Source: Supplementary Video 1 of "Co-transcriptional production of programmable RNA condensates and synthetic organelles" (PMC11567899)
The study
The authors design four-armed RNA "nanostars", each a single RNA strand that folds as T7 RNA polymerase transcribes it from a DNA template. Arms end in kissing loops, short sequences meant to pair with identical loops. The system is cell-free.

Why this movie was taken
It follows one RNA design per sample in bulk solution in sealed glass capillaries at 30 °C. Top row, left to right: designs A, B and C, with self-complementary loops that differ between designs. Bottom row: controls A-bar and B-bar, with scrambled loops; the bottom right panel is empty. Red is malachite green bound to its RNA aptamer (A, A-bar); cyan is DFHBI bound to the Broccoli aptamer (B, B-bar); C carries both aptamers and appears white. The dyes light up when bound to the aptamers. Epifluorescence, contrast-enhanced, so brightness should not be compared between panels. Frames every 15 min for 10 h, then every 30 min; the printed clock counts from the start of imaging, 1–2 h after mixing. Scale bars 50 µm.

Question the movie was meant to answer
How does the distribution of each RNA change over time, and does it depend on the loop sequences?

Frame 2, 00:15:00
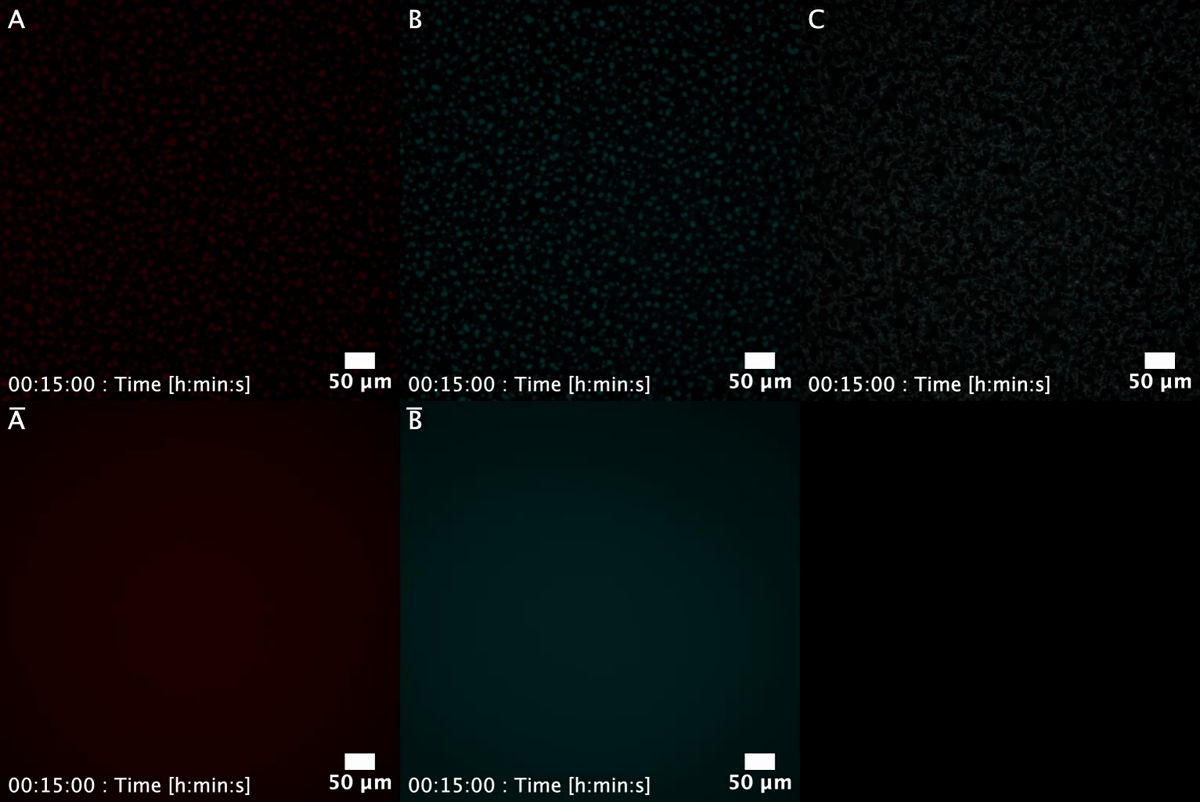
Each capillary is a small RNA factory: T7 RNA polymerase reads a DNA template and releases strands that fold into four-armed nanostars as they are made. An arm's kissing loop can pair with the same loop on another star, so each molecule can hold up to four neighbours. Many weak, reversible bonds of this kind can draw RNA out of solution into a dense phase, as in other multivalent nucleic-acid systems. Malachite green and DFHBI light up only in folded aptamers, so their signal maps where the RNA is. The movie tests whether the loop sequence decides if, and in what form, the RNA gathers as transcription continues.

One to two hours after mixing, designs A and B have already condensed, forming hundreds of separate, compact bodies typically about 10 µm across, the larger ones near 15–20 µm, with dark, RNA-poor solution between them. Design C has also gathered, but into thin, branched, irregular clusters, probably because its bonds rearrange too slowly for them to round up; its extra aptamer may also contribute. The scrambled controls make folded RNA too, since their dyes glow, yet it stays dispersed; the smooth fall-off toward the edges is uneven illumination. Pairing loops therefore appear necessary for condensation, while fusion and growth remain to be seen.

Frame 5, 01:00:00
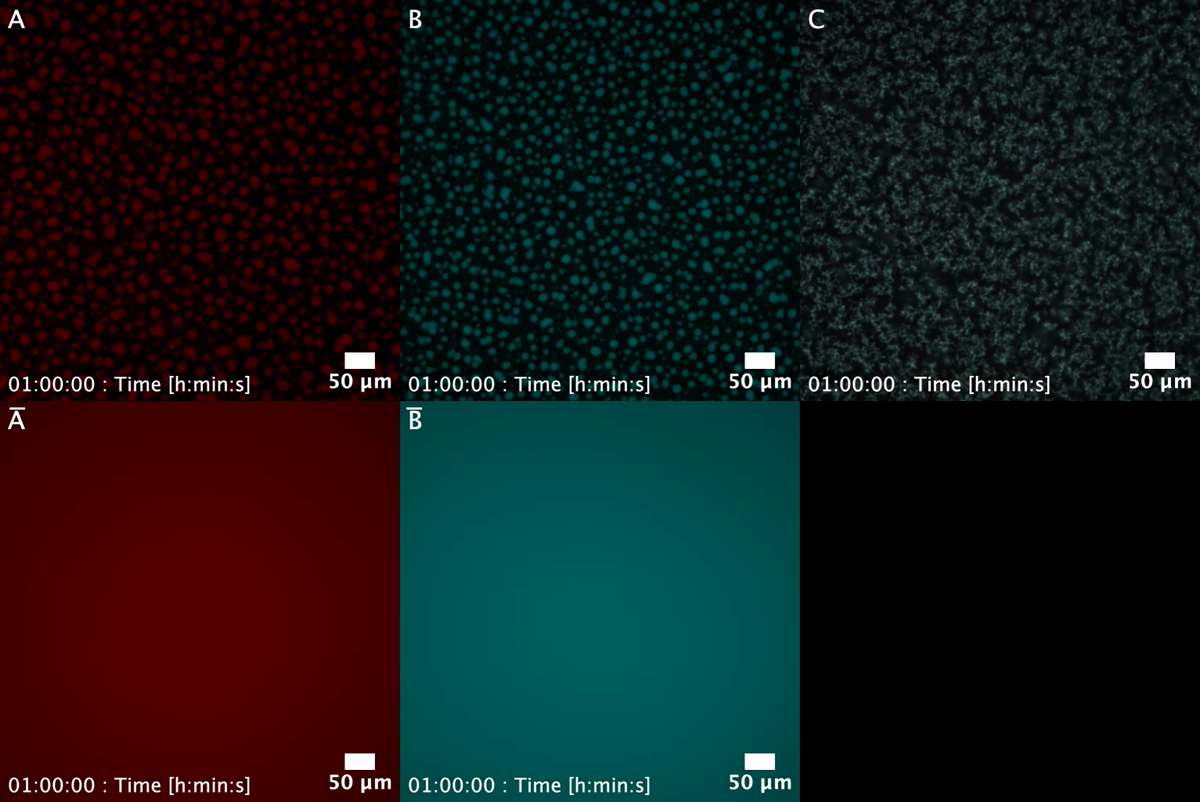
T7 polymerase is still supplying RNA, and the loops decide where it goes. Both scrambled controls brighten steadily from frame to frame, so folded aptamers are accumulating, yet they stay evenly dispersed. Rising RNA concentration without pairing loops is therefore not enough for condensation, at least so far.

Designs A and B put their new RNA into existing condensates, which grow to roughly 15 µm and brighten, partly because epifluorescence sums the light through thicker bodies. They also look fewer and more widely spaced, and some are paired or lobed among mostly rounded neighbours. This suggests liquid-like droplets that grow by taking up fresh nanostars and by coalescing, although 15-minute steps do not resolve individual mergers.

Design C's clusters thicken and brighten into a coarser branched network with clearer gaps, but do not round up. That supports slow internal rearrangement: new stars and colliding clusters probably stick where they land, as in a gel.

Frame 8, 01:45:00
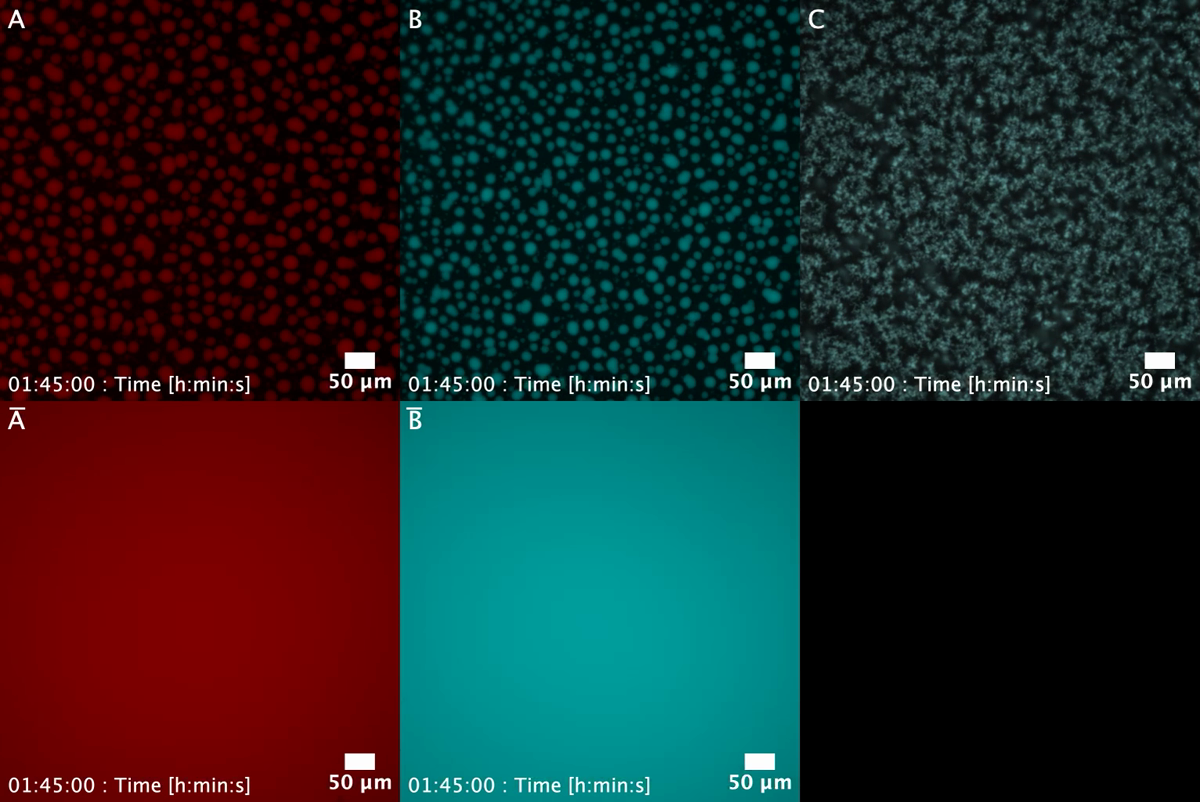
T7 polymerase keeps transcribing at a fairly steady pace: dispersed aptamer signal in both scrambled controls climbs in similar steps every 15 minutes, so nucleotides do not yet appear limiting. Even at this higher RNA level, neither control condenses.

In A and B, the solution between condensates stays RNA-poor while the bodies brighten and enlarge, many now reaching about 20 µm. This is what phase separation predicts: once solution is saturated, extra nanostars enter the dense phase. Faint haze around B's droplets may be out-of-focus light. Droplets are also fewer, so uptake alone cannot explain the growth; neighbours are probably coalescing. Lobed shapes among rounded ones suggest viscous droplets that take a while to relax after contact, because kissing loops must break and re-pair.

Design C's branches thicken and its RNA-poor gaps widen, yet the network stays ragged. Its clusters seem to gather and add RNA without flowing into spheres, which further supports slow bond rearrangement.

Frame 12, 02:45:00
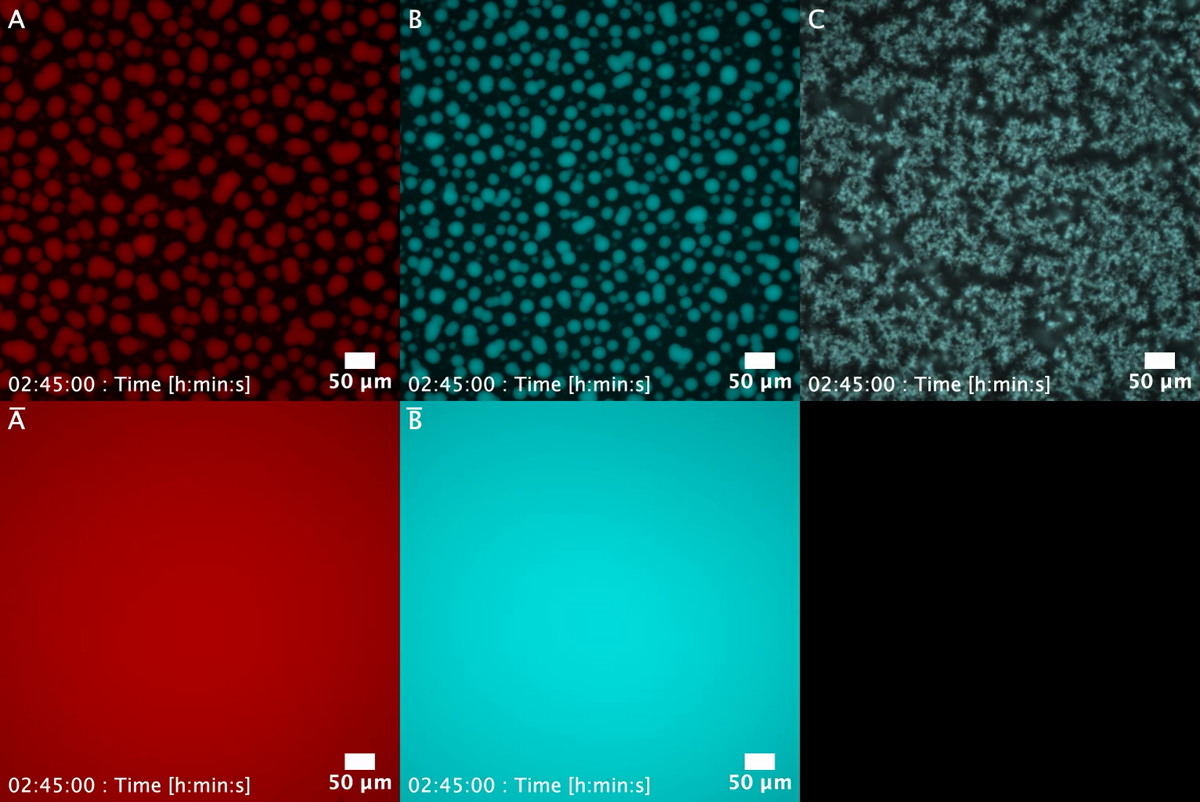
T7 polymerase has not yet run short of substrate: dispersed aptamer signal in both scrambled controls keeps rising at each step, still without condensing.

In A and B, uptake and coalescence now act together. Isolated droplets gain roughly 25–30% in volume over the hour without touching anything, so they are still taking up fresh nanostars. Meanwhile some close neighbours give way to two-lobed bodies, apparently by merging, and droplets become about a third fewer. Droplets this large diffuse slowly and have probably settled on the capillary floor, so growth itself likely brings them into contact. A's droplets are now typically about 31 µm wide and B's about 22 µm, with longer fused shapes among both. The lead of A could reflect different loop strength, RNA yield or fusion speed; this movie cannot separate these.

Design C's network brightens and gathers into denser patches, opening long RNA-poor channels, yet its fine branches persist. Clusters probably shift and stick together as solid-like pieces, with settling or local contraction opening the gaps, rather than flowing internally like A and B.

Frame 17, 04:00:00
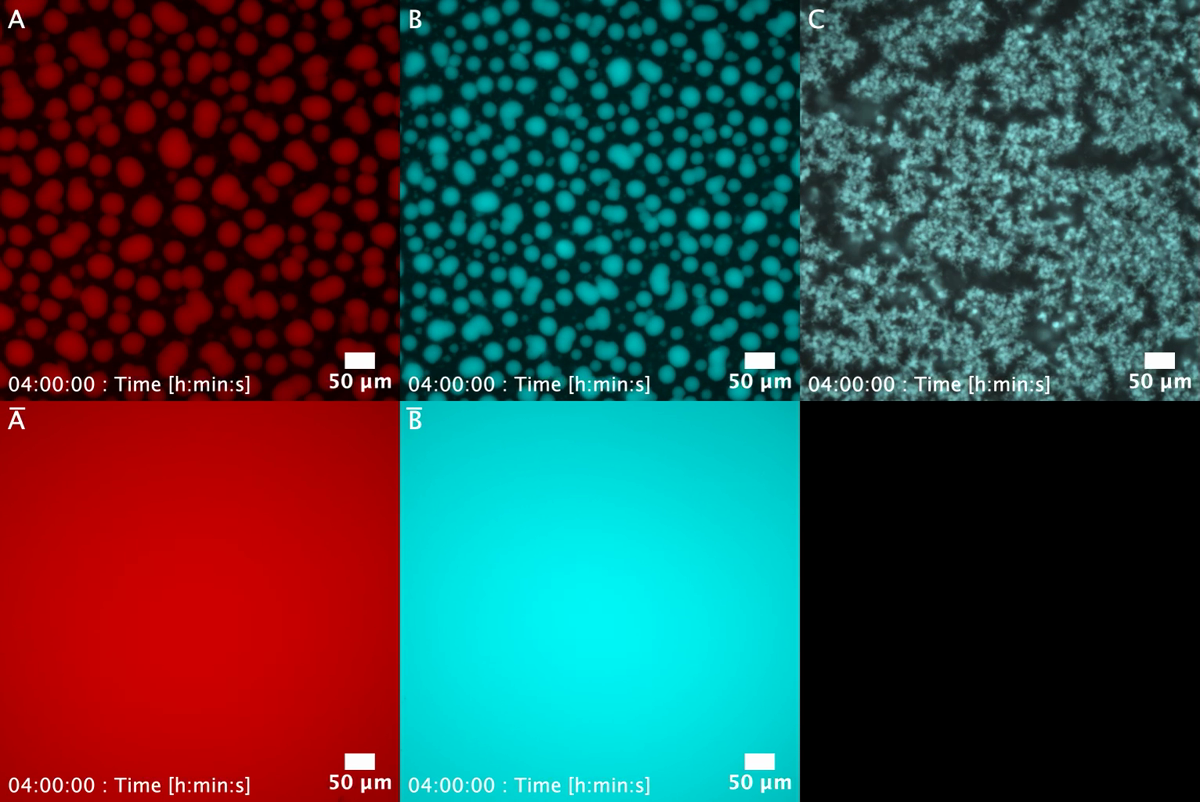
Fusion now dominates the reshaping of A and B, and A gives the clearest sign that its condensates flow. A chain of joined droplets around a small gap closes into one compact oval, and a nearby elongated body rounds up, so kissing loops break and re-pair fast enough for surface tension to reshape bodies tens of micrometres wide within about an hour. A's droplets become fewer and larger, many about 35–45 µm wide. B also enlarges but keeps more, smaller droplets and many two-lobed pairs. Slower merging or less dense phase could explain that.

C's patches largely keep their pattern while brightening and pulling apart, so its channels widen. This looks like a cohesive gel tightening locally, though settling remains possible.

Both controls still brighten without condensing. Their later steps look smaller, so transcription may be slowing, although limited free dye, or display saturation in B-bar, could also flatten the rise.

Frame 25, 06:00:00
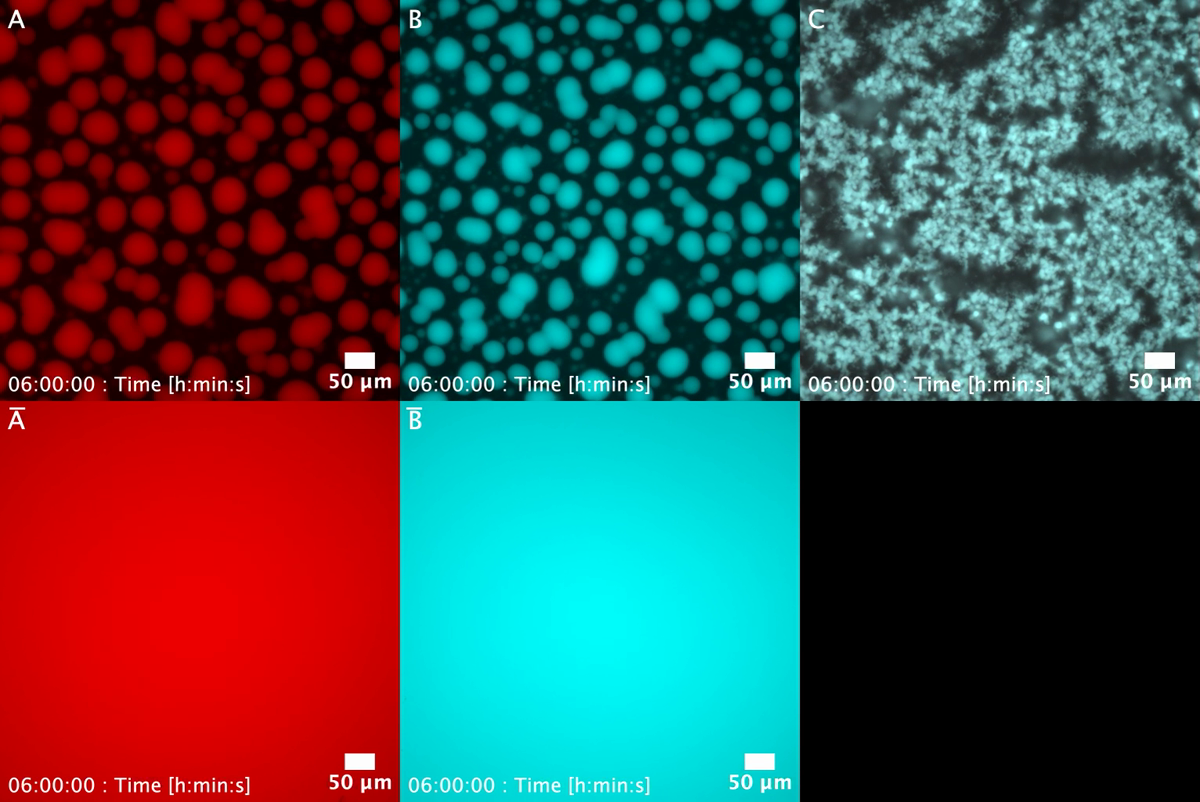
Coalescence now drives most of the change in B: its crowded droplets nearly halve in number, giving way to larger and often lobed bodies. One joined body becomes a smooth oval about 85 µm long within roughly an hour, so B's kissing loops also rearrange fast enough to flow. A coarsens too. B narrows A's lead without closing it, with typical widths near 43 µm against 54 µm. Uptake is fading in both: isolated droplets gain about 13% in volume in the first hour but only 6–9% in the second. Small, dim droplets persist in the widening gaps of both; they may be survivors, late arrivals from above or newly nucleated from continuing transcription.

C keeps the layout of its branches and channels, but it is not static: its strands thicken and both aptamer signals rise by about a quarter to a third. Added RNA probably builds on a framework that reorganises little.

A-bar still brightens without condensing, so transcription continues there. B-bar barely changes, even in its dimmer periphery, so display saturation alone cannot explain the plateau. Because B's isolated droplets are still growing, scarce free DFHBI or bleaching is likelier than an end to synthesis.

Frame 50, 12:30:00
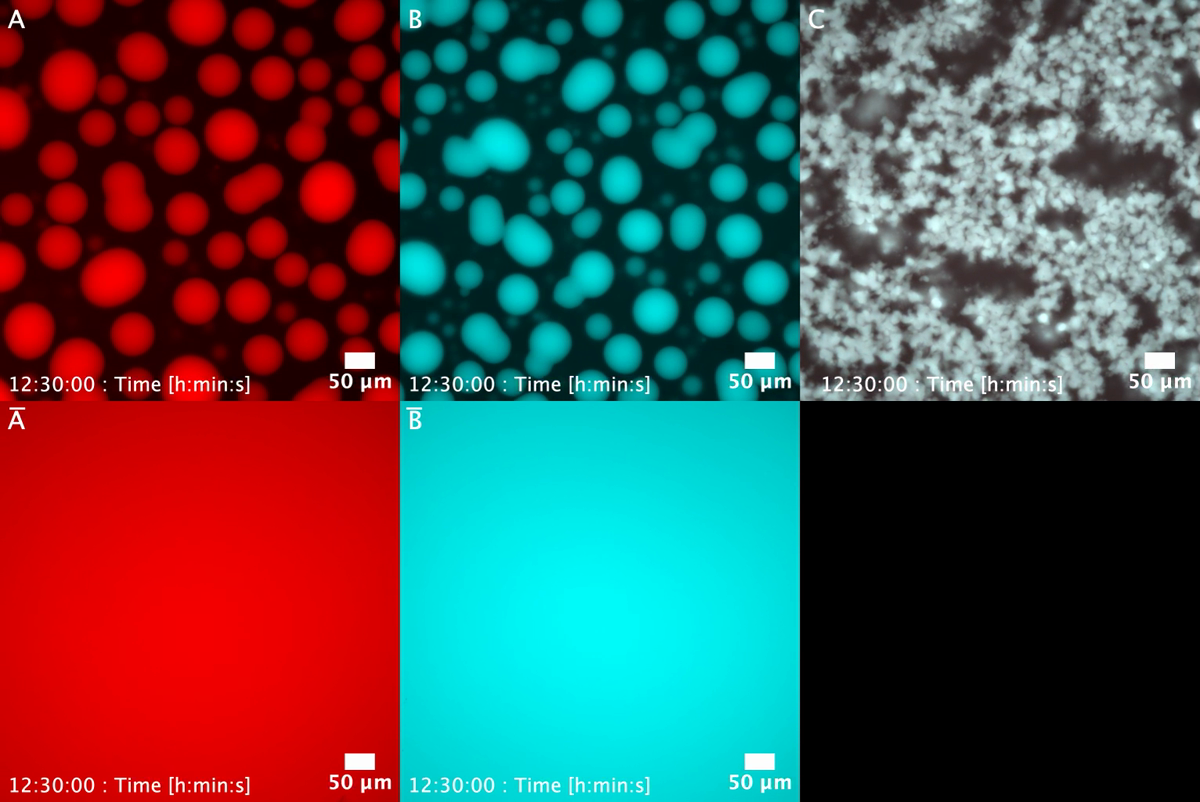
Coalescence continues in A and B but becomes rarer as neighbours merge and gaps widen. In A, one two-lobed body becomes an oval and then almost a sphere about 90 µm across over roughly three hours. Rounding took nearer one hour in smaller bodies, as expected for viscous liquids, where relaxation time grows with size. New peanut-shaped pairs keep forming, so A stays fluid; B coarsens similarly.

Isolated droplets stop growing at about 8–9 hours in A and 9–10 hours in B, the best sign here that net RNA production is ending. A-bar peaks near 8 hours and dims by about 5%, then partly recovers when imaging slows to every 30 minutes. That points to bleaching by the imaging light, so its fade alone cannot date the end of synthesis. B-bar stays flat.

C keeps its large-scale branches and channels, but its fine filaments thicken from about 14 to 22 µm into chunky, bead-like strands, through added RNA or very slow bond exchange. Its Broccoli signal plateaus while malachite green keeps climbing, which suggests scarce free DFHBI, possibly with some bleaching. Neither control has condensed, so loop pairing remains decisive.

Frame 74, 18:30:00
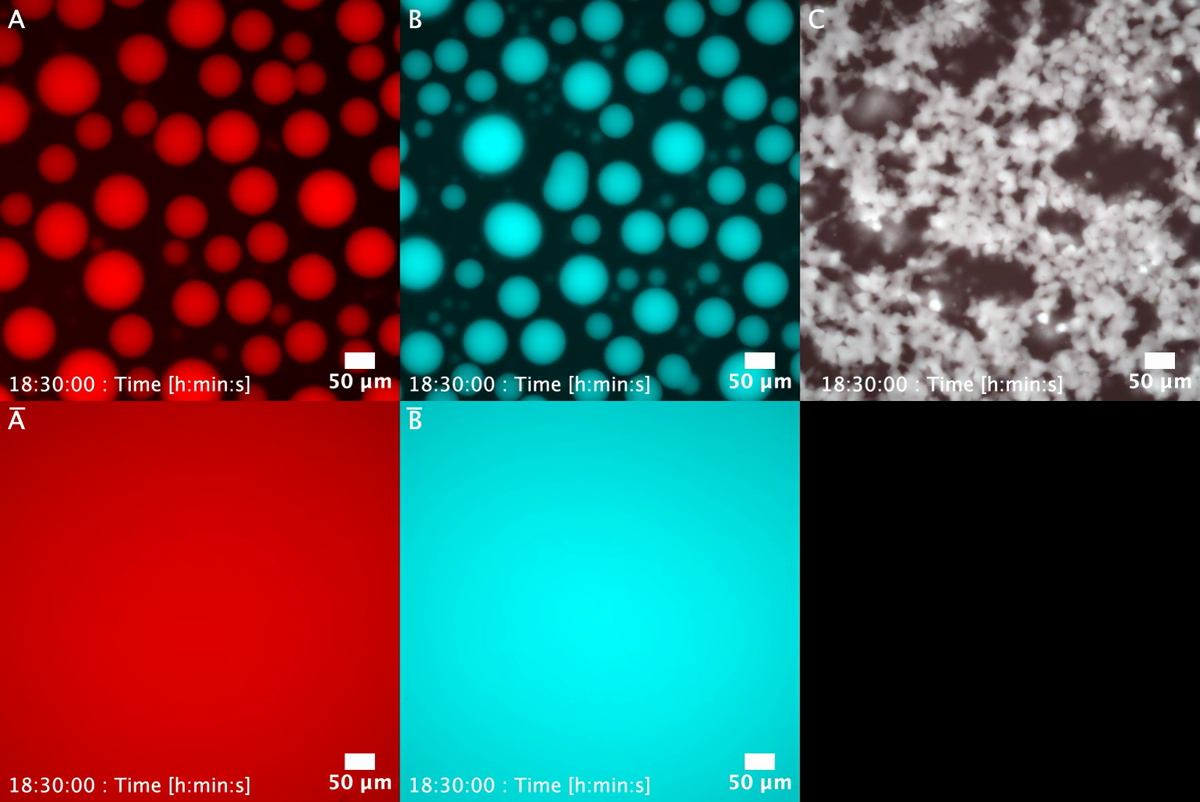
Transcription no longer seems to feed the condensates: isolated droplets in A and B hold nearly constant size for six hours, so coarsening now comes almost entirely from fusion. Small droplets also persist beside much larger ones without obvious shrinkage, suggesting little RNA escapes to ripen its neighbours.

Most fused bodies finish rounding. A's peanut-shaped pair becomes a sphere roughly 90 µm across in about three to four hours, whereas B's two largest bodies, about 100 and 107 µm across, take about five. Most of that difference is size. Elongation decays with a time constant of about 1.8 hours per 100 µm of diameter in A and 2.0 in B. B may therefore be slightly more viscous relative to its surface tension, but both are similar liquids whose kissing loops exchange partners over comparable times. A smaller B pair that joined late is still two-lobed.

C keeps its large channels, but its beads merge into thicker, smoother strands, now about 30 µm wide. Slow bond exchange probably explains this, although C's malachite green signal still rises, so late addition of RNA or dye is not excluded.

A-bar dims steadily, consistent with bleaching, dye loss or RNA degradation; B-bar stays flat. Both remain dispersed.

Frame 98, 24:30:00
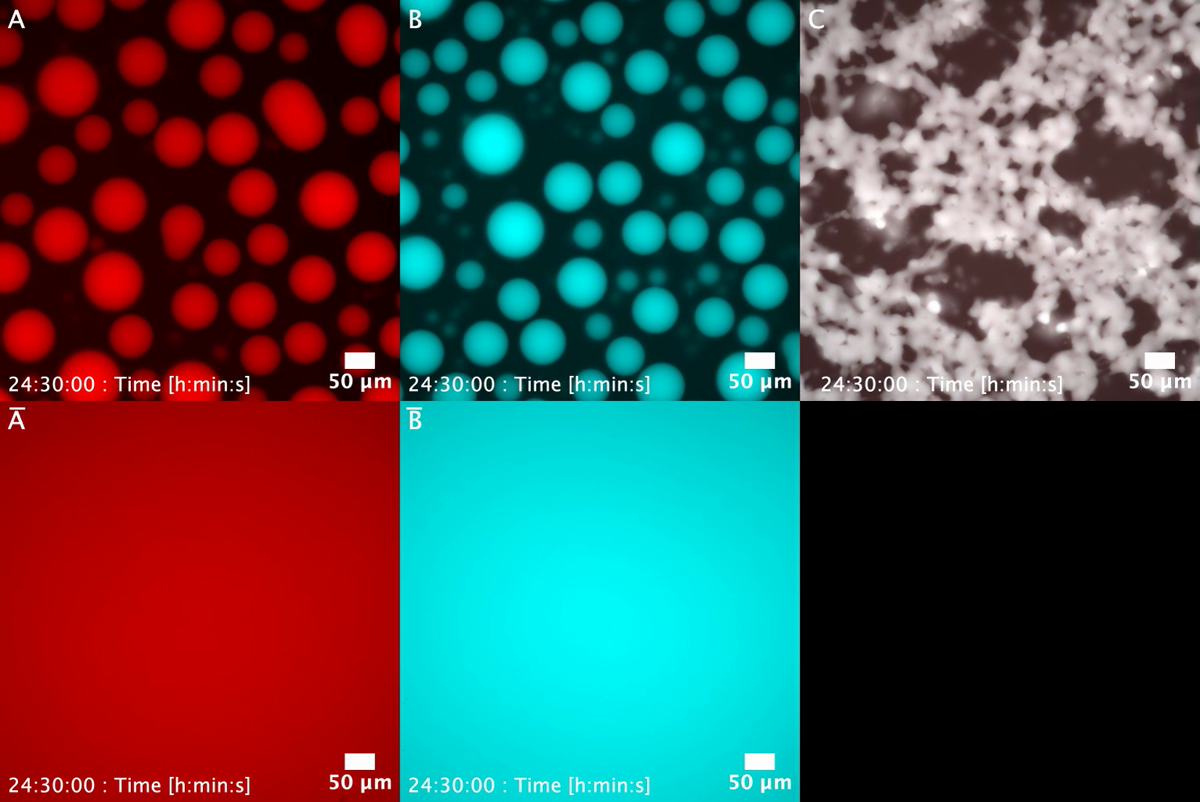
Fusion is now rare and limited by droplets meeting, but the condensates still flow more than a day after mixing. In A, two touching droplets merge into an egg-shaped body over about three hours. That body then meets a third droplet, forms a peanut shape, and becomes a smooth oval about 130 µm long within two hours of contact. A smaller droplet is absorbed by a neighbour in about two to three hours, and another pair has just reached a teardrop shape. Kissing loops therefore still exchange partners, with no clear sign of hardening. Yet other neighbours stay nearly touching, unfused, for six hours, probably because heavy settled droplets barely move.

B's two-lobed body becomes a sphere roughly 80 µm across within two to three hours, after which B changes little. Unfused droplets in both keep their size, again arguing against appreciable ripening.

C's strands grow smoother and thicker, closing some pores and widening others within the same large framework, consistent with very slow flow. A-bar dims further, B-bar stays flat, and neither condenses.

